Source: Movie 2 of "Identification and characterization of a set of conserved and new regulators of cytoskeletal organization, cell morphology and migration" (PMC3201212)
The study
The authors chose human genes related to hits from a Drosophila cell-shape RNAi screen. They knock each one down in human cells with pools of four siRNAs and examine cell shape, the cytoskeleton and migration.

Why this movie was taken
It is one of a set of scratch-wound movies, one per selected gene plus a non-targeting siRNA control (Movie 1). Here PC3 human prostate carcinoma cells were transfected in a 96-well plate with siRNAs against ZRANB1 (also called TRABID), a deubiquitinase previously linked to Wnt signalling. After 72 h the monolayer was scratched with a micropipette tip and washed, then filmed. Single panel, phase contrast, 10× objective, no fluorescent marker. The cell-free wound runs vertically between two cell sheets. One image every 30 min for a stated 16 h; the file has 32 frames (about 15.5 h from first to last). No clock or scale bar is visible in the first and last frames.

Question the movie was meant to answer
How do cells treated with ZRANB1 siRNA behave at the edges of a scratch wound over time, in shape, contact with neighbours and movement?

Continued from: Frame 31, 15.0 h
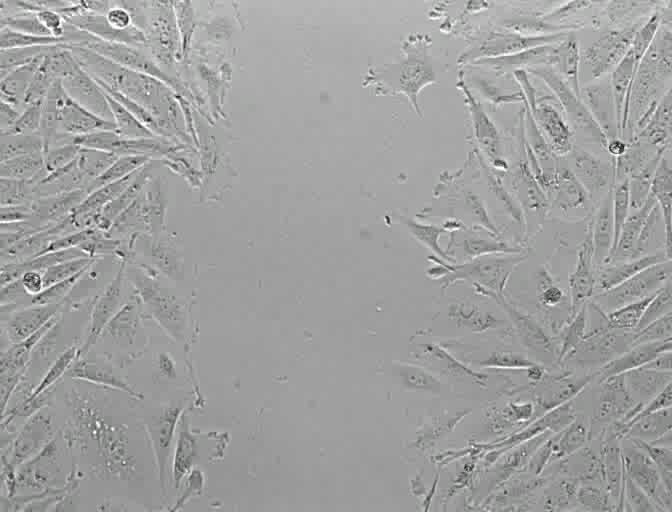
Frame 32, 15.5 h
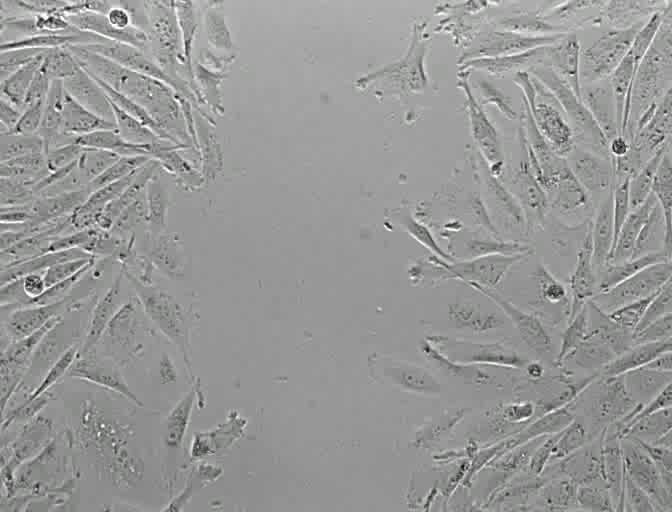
The loose cells keep trading one polarity for another to the end. At the lower left, a loose cell makes a real step into the wound: its body leaves the neighbouring spindle's flank, shortens and follows its ruffled front, fitting rear release and contraction behind actin protrusion. The border cell above loses its faint gap-facing edge and narrows again, so the respreading I reported at 15.0 h did not last, although its process tip stays anchored.

The escaped upper-right cell loses its tail and becomes angular. Its two fronts have drawn out into two arms with a concave edge between them, probably held under tension by end adhesions, and one arm now reaches back toward the sheet. Lower on that margin, a flat cell's thin front advances and a neighbour extends a ruffled tip.

After 15.5 h the cell-free area has shrunk by only about a third and the wound remains wide open: these cells move, but without sustained, shared direction. In the non-targeting control movie, many single cells enter the gap and more than half of it fills in the same time. That fits impaired migration after ZRANB1 siRNA, although one movie per condition cannot prove it.

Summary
Scratching gave the border cells free substrate. They probably advance by actin protrusion, adhesion and myosin-driven rear release, none of it labelled here. After about an hour of edge repair, border cells on both sides were protruding by 1.5 h. From 3.5 h they moved unevenly, with fronts repeatedly retracting and respreading. From 6.5 h several polarised along the wound. At the lower left, one cell left its neighbour by 8 h, then reversed repeatedly. At the upper right, a border cell stretched, contracted and turned from 7 h, broke free by 14.5 h and migrated alone at 15.0 h. Deeper spindles mostly stayed packed and aligned. A few collapsed: an upper-left spindle by 8 h, and a rounded cell on the right that blebbed at 11.5–12.0 h, suggesting apoptosis. Closure was slow but real: the cell-free area shrank by about a third, faster in the first 4 h than later, and the wound remained open.

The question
Edge cells alternate between spindles, broad thin sheets and compact bodies (4.5, 9.5 and 12.5 h). Contacts are loose: neighbours slide past one another and a few cells detach. Movement is active but reverses often and runs along the wound, so net advance is modest. The control movie differs clearly. From a similar free area, many control cells round up, leave the sheet and cross the gap singly, and more than half of it fills by 15.5 h. Most ZRANB1-siRNA cells instead stay in spindle-rich sheets. Looseness itself is not the phenotype, since PC3 cells lack detectable α-catenin (PMC3864842) and the control scatters more. The comparison supports less productive migration after ZRANB1 siRNA. A plausible route is APC: Trabid patient variants impede APC delivery to microtubule plus ends, and Trabid binds the cytoskeletal STRIPAK complex (PMC10723793). Neither is seen here. Proof needs replicate wounds matched for density, confirmed knockdown, individual siRNAs and rescue; an ARC siRNA movie also shows packed spindles and slow closure, so the phenotype is not unique to ZRANB1.

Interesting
1. Several border cells elongate along the wound rather than across it (6.5–12.5 h). Neighbour contacts, edge tension, scratch-altered substrate or mislocalised APC could steer them. I am confident of the pattern, not the cause. Track orientation against the control, label actin, paxillin and APC, and compare scratches with barrier-made gaps.

2. Rounded cells fail to divide. The small right-hand sphere is a spindle that collapsed at 5 h, recovered, rounded at 7 h and never divided. The large sphere appears at 8.5 h against one of two cells that lay side by side at 0 h; that cell never spread, vanishes as the sphere persists, and the sphere blebs at 11.5 h. It was possibly a daughter that failed after mitosis. I identified no completed division. TRABID loss causes mitotic errors and cytokinesis failure in mouse fibroblasts (PMC10220035), so this is worth testing, but the control also contains refractile, fragmenting cells. Use H2B-GFP, a caspase-3/7 reporter and matched counts.

3. A very large, flat cell at the lower-left border barely moves while phase-bright vesicles gather around its centre, conspicuous at 9.5 and 12.5 h and smaller and more numerous at 15.5 h. This could be macropinocytosis, lysosomal swelling, lipid storage, senescence or disturbed autophagy, since TRABID stabilises the autophagy kinase VPS34 (PMC10220035). The vesicles are clear; their identity is unknown, and this is one cell. Test with dextran uptake, LysoTracker, LC3, a lipid dye and senescence-associated β-galactosidase.

